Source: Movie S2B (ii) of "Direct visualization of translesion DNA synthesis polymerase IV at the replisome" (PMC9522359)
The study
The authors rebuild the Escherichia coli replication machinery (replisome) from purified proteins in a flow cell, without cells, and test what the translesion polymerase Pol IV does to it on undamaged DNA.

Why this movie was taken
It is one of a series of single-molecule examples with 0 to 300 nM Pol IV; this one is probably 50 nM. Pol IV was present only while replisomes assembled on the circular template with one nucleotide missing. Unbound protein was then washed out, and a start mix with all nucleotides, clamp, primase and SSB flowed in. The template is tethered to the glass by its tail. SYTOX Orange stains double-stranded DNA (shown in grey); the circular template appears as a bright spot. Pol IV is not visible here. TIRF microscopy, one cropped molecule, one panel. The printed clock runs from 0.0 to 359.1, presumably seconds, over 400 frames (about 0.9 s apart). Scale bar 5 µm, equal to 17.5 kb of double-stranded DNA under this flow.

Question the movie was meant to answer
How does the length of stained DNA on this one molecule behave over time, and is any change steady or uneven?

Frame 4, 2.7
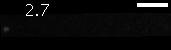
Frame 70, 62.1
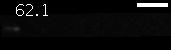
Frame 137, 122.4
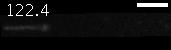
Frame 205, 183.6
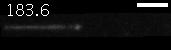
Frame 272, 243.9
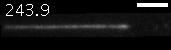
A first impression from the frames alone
Each lull is followed by a burst that repays about what was missed, so the fork may keep unwinding while lagging-strand duplex synthesis stalls and then catches up. Seen (tracking in the notes): the circle nearly stops at 67-74, then gains about 4 kb by 80. It stands still at 199-207, then jumps about 1.2 µm (about 4 kb). It moves at about 200 bp/s from 143 to 176, then nearly 700 to 198. Averaging each lull with its burst gives about 310 bp/s for 67-80 and about 375 for 143-198, close to the neighbouring paces of 215-360. The second pause plus its jump also averages near 350 if the jump ends around 211. Established: in rolling-circle copying, leading-strand synthesis alone displaces single strand and adds no net duplex. SSB-coated single strand stains poorly with SYTOX and is short at low force. Inference: the flat stained signal during pauses does not show that the helicase and leading-strand polymerase stopped. A lagging-strand stall would look the same, and later filling would give a burst faster than the fork. The notes read these as whole-replisome pauses, which this may overturn. Reversible sticking to glass could also give stop-and-jump, but duplex signal should then keep rising during the stop.

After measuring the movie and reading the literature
One DNA-copying slowdown shows an unfilled gap
On one DNA molecule being copied, one slow phase came with a poorly stained gap behind the moving circle that closed in the following fast phase, as if one strand had fallen behind, but most lulls here and in four other molecules show no such gap and are not repaid by the bursts after them.

A DNA circle is copied and its displaced strand is made into stained duplex by the lagging-strand polymerase. The first reader saw a burst after each lull and suggested that the fork never stopped: only lagging-strand filling did, and then caught up.

As a general rule this fails. The lulls and bursts are real: 24 then 636 bp/s, 216 then 695, and 171 then 874, with pair averages of 310, 400 and 419 against 336 overall. But by one automatic rule over five molecules only 6 of 20 lulls average out to within 10% of the mean with the stretch that follows; 12 fall short. Shuffling finds no compensation in any of five molecules. Hand-picking a lull and its burst tends to give a near-average pair.

One event gives the mechanism some direct support. As the circle slows from frame 160, a dim gap opens behind it, reaching 0.43 of tail stain by frames 193-198. When the circle speeds up the gap is left behind, and by 211-216 it has closed. On wider averages the contrast is modest. Sibling S2B iii has a break at the end of a long pause, closed within a few frames.

The link to lulls is weak. A gap deeper than usual for its molecule marks 4 of 17 measurable lulls, in 3 of 5 molecules, against 1.7 expected by chance; 2 of the 4 had closed soon after. The short stop in this movie has none, and none of three lulls in S2B i has one. The no-Pol IV molecule S1B has gaps outside lulls, so gaps do not need Pol IV, but nor do they need a lull. Stain did not measurably catch up with length by the end of the main burst, and one gap is never filled. Sticking to glass is disfavoured in the one stop tested.

So the gap and its closing are seen. That it is SSB-coated single strand, that the fork kept unwinding, and that this set the pace are untested; labelled SSB or leading-strand-only reactions are needed.

The paper plots this molecule in Fig. 2 ii as random bursts and pauses; Fig. 1A draws a single-strand loop at the fork, but I read no discussion of gaps. Gaps without free polymerase are known. The 2017 Cell paper, which probably holds the general idea, could not be opened. This is a small new case of a known kind.

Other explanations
1. Whole-replisome rate switching and pausing, with occasional gaps as a side event (the authors' reading of pauses). For: 14 of 20 lulls not repaid to within 10%, 13 of 17 without an unusual gap, gaps outside lulls. Against: does not itself predict a gap forming in the slow phase and closing in the burst. About 0.7 for the lulls as a whole. A looped single strand would be invisible, so continued unwinding is not excluded.
2. Lagging-strand loop release: the circle jumps and exposes dark single strand. For: S2B iv frames 228-229 and S2B iii 257-258 jump as the dark stretch appears or widens. Against: in main the gap grows gradually before the burst. About 0.3 for those 2 jumps; untested.
3. Reversible sticking to glass. Predicts stain rising near 336 bp/s in the stop; at 220-231 it is -109 +/- 129 (flat-fielded) or 95 +/- 92 (not flat-fielded). About 0.07; tested in 1 of 3 lulls.
4. Artefact: laser steps near frames 84 and 252 miss the 160-212 gap; DNA leaving the TIRF field or a chance dim patch is not excluded, since the 6-px contrast is modest. About 0.15.

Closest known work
Nearest opened: PMC6486552 (SSB recycling, 2019; passages). With polymerase only pre-assembled, SSB-bound gaps remain between Okazaki fragments; with free polymerase they are filled. Same: gaps are expected here, as the start mix has no Pol III*. Left as new: one gap timed to a slow phase and closed in the burst, seen by DNA stain alone.
PMC8266626 (DnaB, 2021; passages): gaps may form by early polymerase release and are filled by free Pol III. No lull-burst link there.
PMC4041431 (2014; passages): single-strand product does not take the stain used there. No catch-up bursts there.
PMC10123100 (Rep, 2023; passages): spontaneous pauses in rolling circles, not linked to gaps there.
Not opened: PMC5548433 (Graham, Marians, Kowalczykowski, Cell 2017, 'Independent and stochastic action of DNA polymerases in the replisome'), tried but not in the open collection (title). From memory only: the two polymerases act independently and unwinding may continue in pauses, which would already contain the general idea.

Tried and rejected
Regular repayment: rejected by block shuffling in 5 of 5 and by lull counts (6 of 20 within 10%). My earlier count of gaps in '3 of 4' siblings was by eye and is withdrawn: by rule it is 2 of 4, and S1B's gap is not tied to a lull. Gap deficit against speed in main: 0.05 at lag 0, 0.45 at a chosen 10-frame lead, null 5-95% -0.40 to 0.43; in S2B iii 0.35 at lag 0 (null -0.34 to 0.28), i.e. more gap with more speed; S2B iv -0.18: no consistent sign. Stain burst of 1167 +/- 102 bp/s in S2B iv set aside: tail saturated, brightness change near frame 278; retry on unsaturated rows failed. S1B stain 1206 +/- 57 against length 895 +/- 30 not used, being the same kind of estimate without a check. Stain excess in main (1108 against 720) vanished after flat-fielding. Stain totals in S2B i and iii unreliable.

